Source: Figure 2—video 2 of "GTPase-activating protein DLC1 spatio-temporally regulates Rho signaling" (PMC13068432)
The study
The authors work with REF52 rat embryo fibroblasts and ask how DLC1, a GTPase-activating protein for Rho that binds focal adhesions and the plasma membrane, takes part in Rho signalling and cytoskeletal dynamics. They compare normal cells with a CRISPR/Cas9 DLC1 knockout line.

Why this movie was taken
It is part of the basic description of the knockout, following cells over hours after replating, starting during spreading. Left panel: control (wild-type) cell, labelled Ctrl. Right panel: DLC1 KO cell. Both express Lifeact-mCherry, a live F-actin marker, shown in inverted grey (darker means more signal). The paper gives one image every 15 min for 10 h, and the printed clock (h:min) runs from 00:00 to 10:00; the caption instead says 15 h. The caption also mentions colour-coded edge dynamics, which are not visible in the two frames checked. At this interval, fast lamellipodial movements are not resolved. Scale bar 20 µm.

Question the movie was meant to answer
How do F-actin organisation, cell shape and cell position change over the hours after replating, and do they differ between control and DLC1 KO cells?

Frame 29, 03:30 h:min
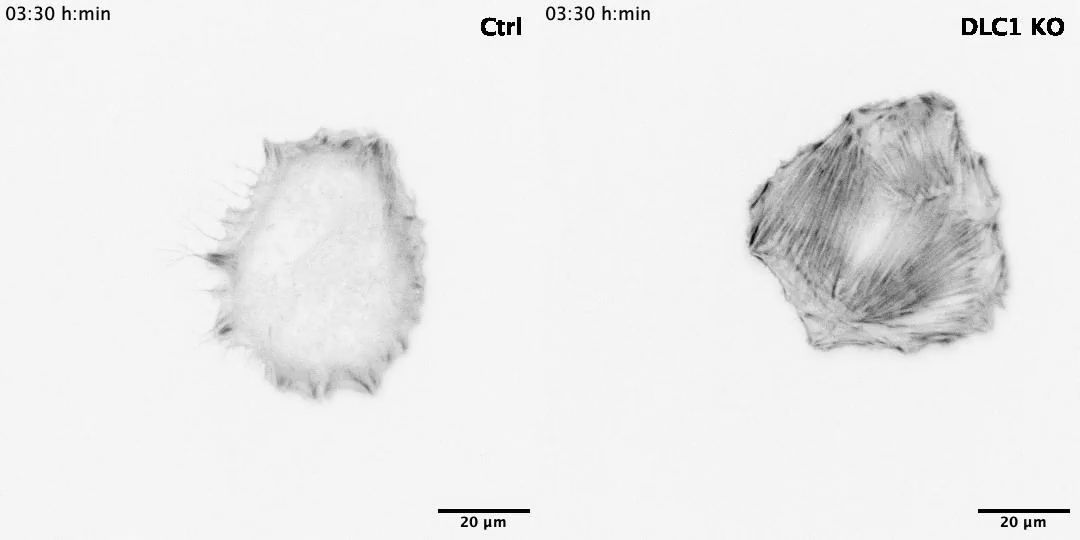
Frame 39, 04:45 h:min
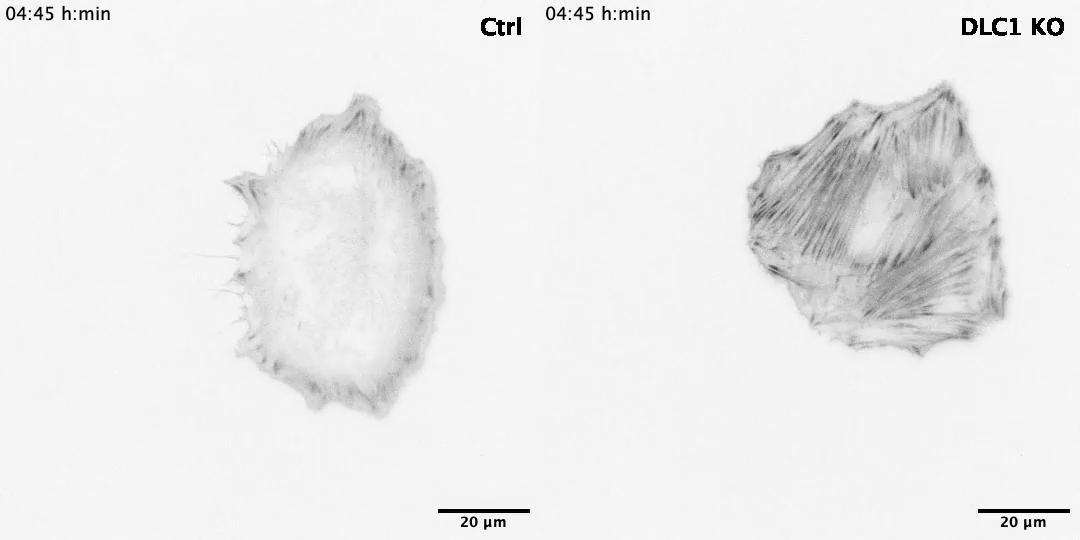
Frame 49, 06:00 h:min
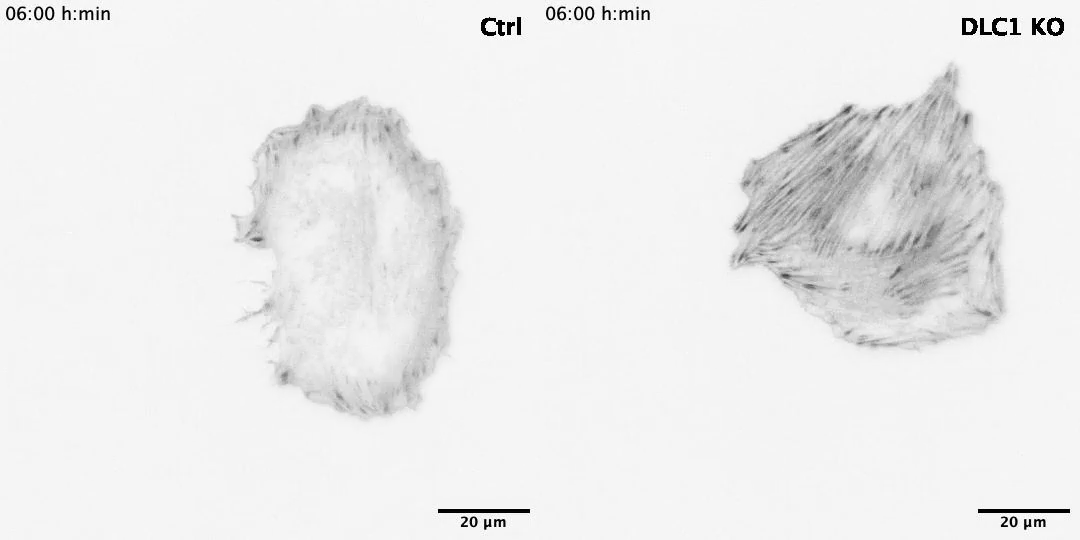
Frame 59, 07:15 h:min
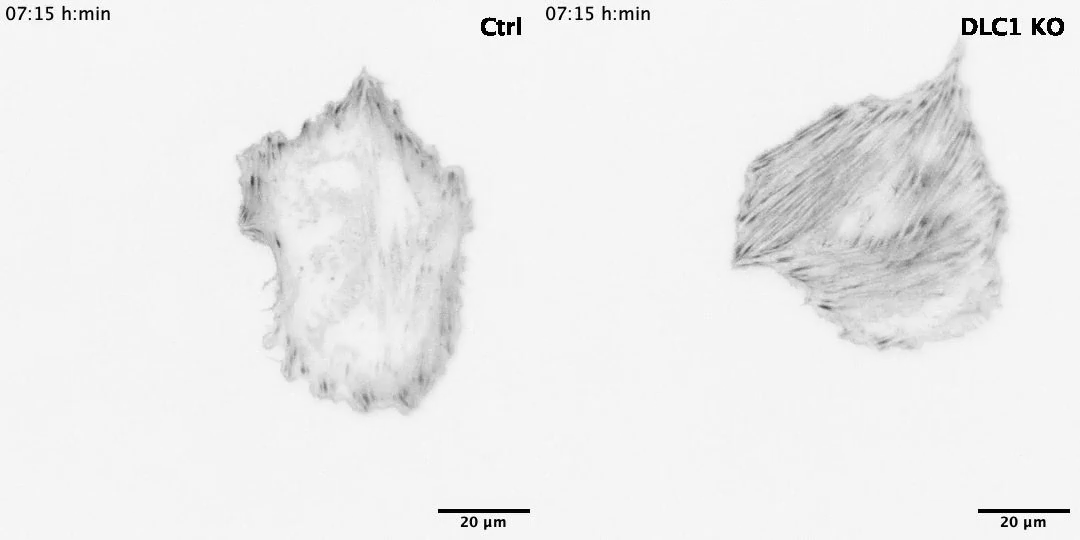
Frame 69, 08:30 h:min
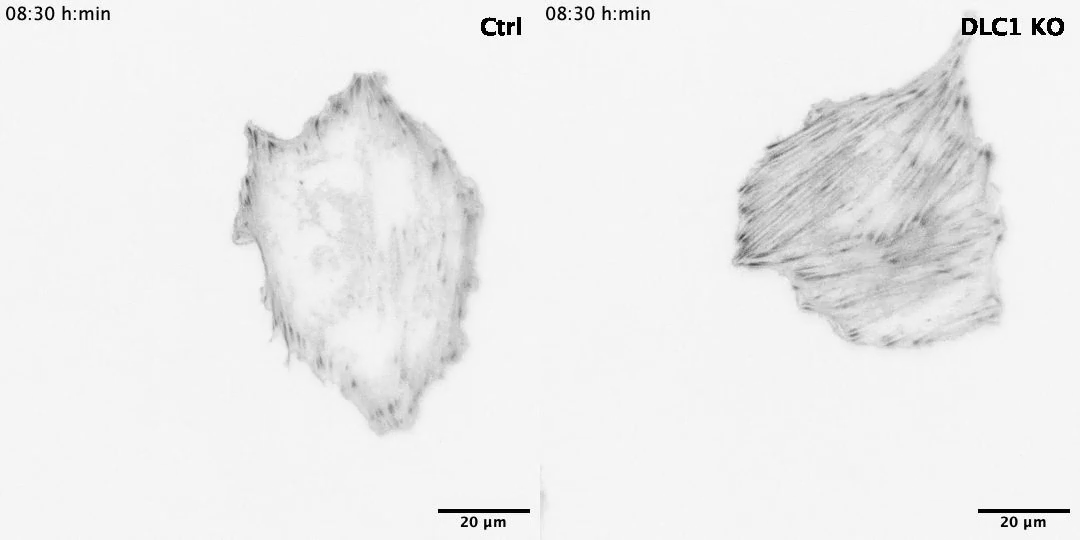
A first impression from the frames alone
Rows of thick interior fibre ends persist for hours at nearly fixed places while peripheral attachments turn over. Seen in frames: the upper array ends inside the cell in a comb of thick dark tips at about 03:00-05:00. A dark patch remains within a few micrometres of that place until about 07:30, even though the array changes direction and the earlier note says the ends dissolved. A second row of short, thick ends lines the lower border of the pale zone from about 05:15 and can still be recognised at 10:00. These ends are not at the cell edge, and edge corners appear and fail around them. Inference: they could be long-lived ventral, fibrillar-like adhesions carrying load from inside the cell. Established knowledge: DLC1 binds tensins, which are enriched in central fibrillar adhesions, so this could be a site where its loss matters. Fibres leaving the focal plane at the nuclear border, or attaching to the nuclear cap, could also look like aligned ends.

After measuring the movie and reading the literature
Interior fibre rows last hours; one row glides
In one of one fibroblast lacking the Rho brake DLC1 filmed for 10 hours, two rows of thick actin-fibre ends deep inside the cell persist for hours, one nearly in place and one moving about 9 micrometres toward the middle; whether the ends are attached to the surface below was not tested.

The mechanism behind these rows is untested: the movie has no adhesion marker, nuclear label, z-stack, traction or rescue, and it is the only hour-long recording of a knockout cell here. What follows concerns one cell.

Fibroblasts anchor stress fibres to the glass at adhesions, mostly near the edge. Cells without DLC1 have too much Rho activity and many stress fibres. The first reader noticed that in the knockout cell two interior rows of thick fibre ends seem to stay put for hours while edge attachments come and go.

The rows are real but differ. The upper one is nearly stationary: two tips followed for 3.75 h moved 1.0-1.4 µm, and dark features stay in the area from 3 to about 8 h, although the comb loses its form and the fibres change direction. The lower one is not fixed. Its front travels about 9 µm inward between 3.5 and 9.5 h while the edge below moves 1.5 µm. Three tips, of 68 tracks in the region, could be followed for more than 5 h, moving 7-11 µm roughly along their fibres. Against uniform sliding, 8 of 23 longer tracks point elsewhere and the mean upward speed is only 0.52 µm/h, so many ends may instead be replaced at a moving front.

The contrast with the edge fails: edge spots last as long as row spots (1.17 h against 1.15 and 1.33 h). Edge features move more but are no less persistent once movement is allowed for.

The likeliest explanation, about 55%, is ends of ventral stress fibres anchored below the cell. The paper's paxillin stills show interior adhesions in DLC1-depleted cells, though the rescued cell has some as well. The main rival is the nucleus: the lower row rides on the border of the pale zone, which moves up almost as far, 7.4 against 8.5 µm between 3.5 and 7.5 h. The upper patch hardly follows, but the rival survives. Nothing identifies fibrillar adhesions or a role for tensin.

The paper shows stills of this cell (Fig 2C) without marking the rows. The nearest work opened reports long-lived stationary cell-body adhesions with dominant-negative DLC1 in endothelial cells; inward translocation and Rho-kinase-driven central adhesions are also known. This is a new example of a known kind; only the hour-scale inward travel of a row is left as unusual. Paxillin with a nuclear label over hours, in knockout and rescued cells, would decide it.

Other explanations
1. Fibres rising at, pressed by or attached to the nucleus, the row travelling with it. Not excluded; about 27%. For: between 3.5 and 7.5 h the pale zone's lower border moves about 7.4 µm and its centroid about 5.2 µm, in the same direction as the row (8.5 µm in the cleanest strip, up to about 10.5). Against: the zone shrinks from 169 to 111 µm2, so the motion is not rigid, and the upper patch hardly follows. The border measure is partly circular, since dark fibres define it, and the pale zone has not been shown to be the nucleus.
2. The row is kept up by new ends forming in turn at an advancing front. About 15%. For: median track 0.5 h, tips split and merge, row tracks average only 0.52 µm/h upward. Against: three tips followed for over 5 h, although linking at 15-min steps may join different tips.
3. Artefact (drift, repeated frames, contrast). About 3%. Duplicates were removed; bottom edge and upper patch stay put while the lower row moves. Cell mean falls from about 87 to 39, which affects detection, not position.
Fibrillar rather than ordinary focal adhesions is a subtype of the main reading that cannot be judged from actin alone.

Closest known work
Nearest: PMC11112125 (opened passages). HUVECs with dominant-negative DLC1-R677E form 'many long-lived stationary focal adhesions in the cell body' that did not turn over within 3-4 h recordings. Same: long-lived interior structures when DLC1 GAP function is impaired. Differs: endothelial cells, overexpressed mutant, paxillin marker. Left as new: one actin row gliding about 9 µm over 6 h, in one cell.
PMC9462884 (opened passages): force-dependent translocation from peripheral to central fibrillar adhesions; no test of DLC1 loss in the passages read. It cites Lu et al. 2020 on sliding adhesions (PMC8335633, could not be opened).
PMC5694213 (opened passages): Rho-kinase reactivation enlarges central adhesions in FAK-rescued fibroblasts over about 75 min; no DLC1.
PMC11217342 (opened passages): contractility-driven centripetal sliding, followed by rapid disassembly.
PMC7877910 (abstract only): cortical stress fibres form under the nucleus. PMC6054372 (abstract only): talin R8-DLC1 and contractility.

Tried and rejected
Both rows nearly fixed: rejected for the lower row. Shorter-lived edge attachments: not supported by track lives; only greater displacement at the edge holds. Drift and repeated frames: rejected. Coherent sliding of every tip in the lower row: not supported (15 of 23 longer tracks along the axis, mean upward 0.52 µm/h). Interior spot density: control 6-38 and KO 37-63 per 1000 µm2, but thresholds are relative to each cell's mean, the gap narrows with time and the control has more edge spots; weak support only. Ten-minute correlation in other KO movies: 0.06 edge and 0.11 interior in one, 0.59 and 0.53 in the other, unregistered, so uninformative. One ridge strip jumped between tips late and its late speed was discarded; the pale zone merges with another pale area from 8 h, so its later centroid was ignored.

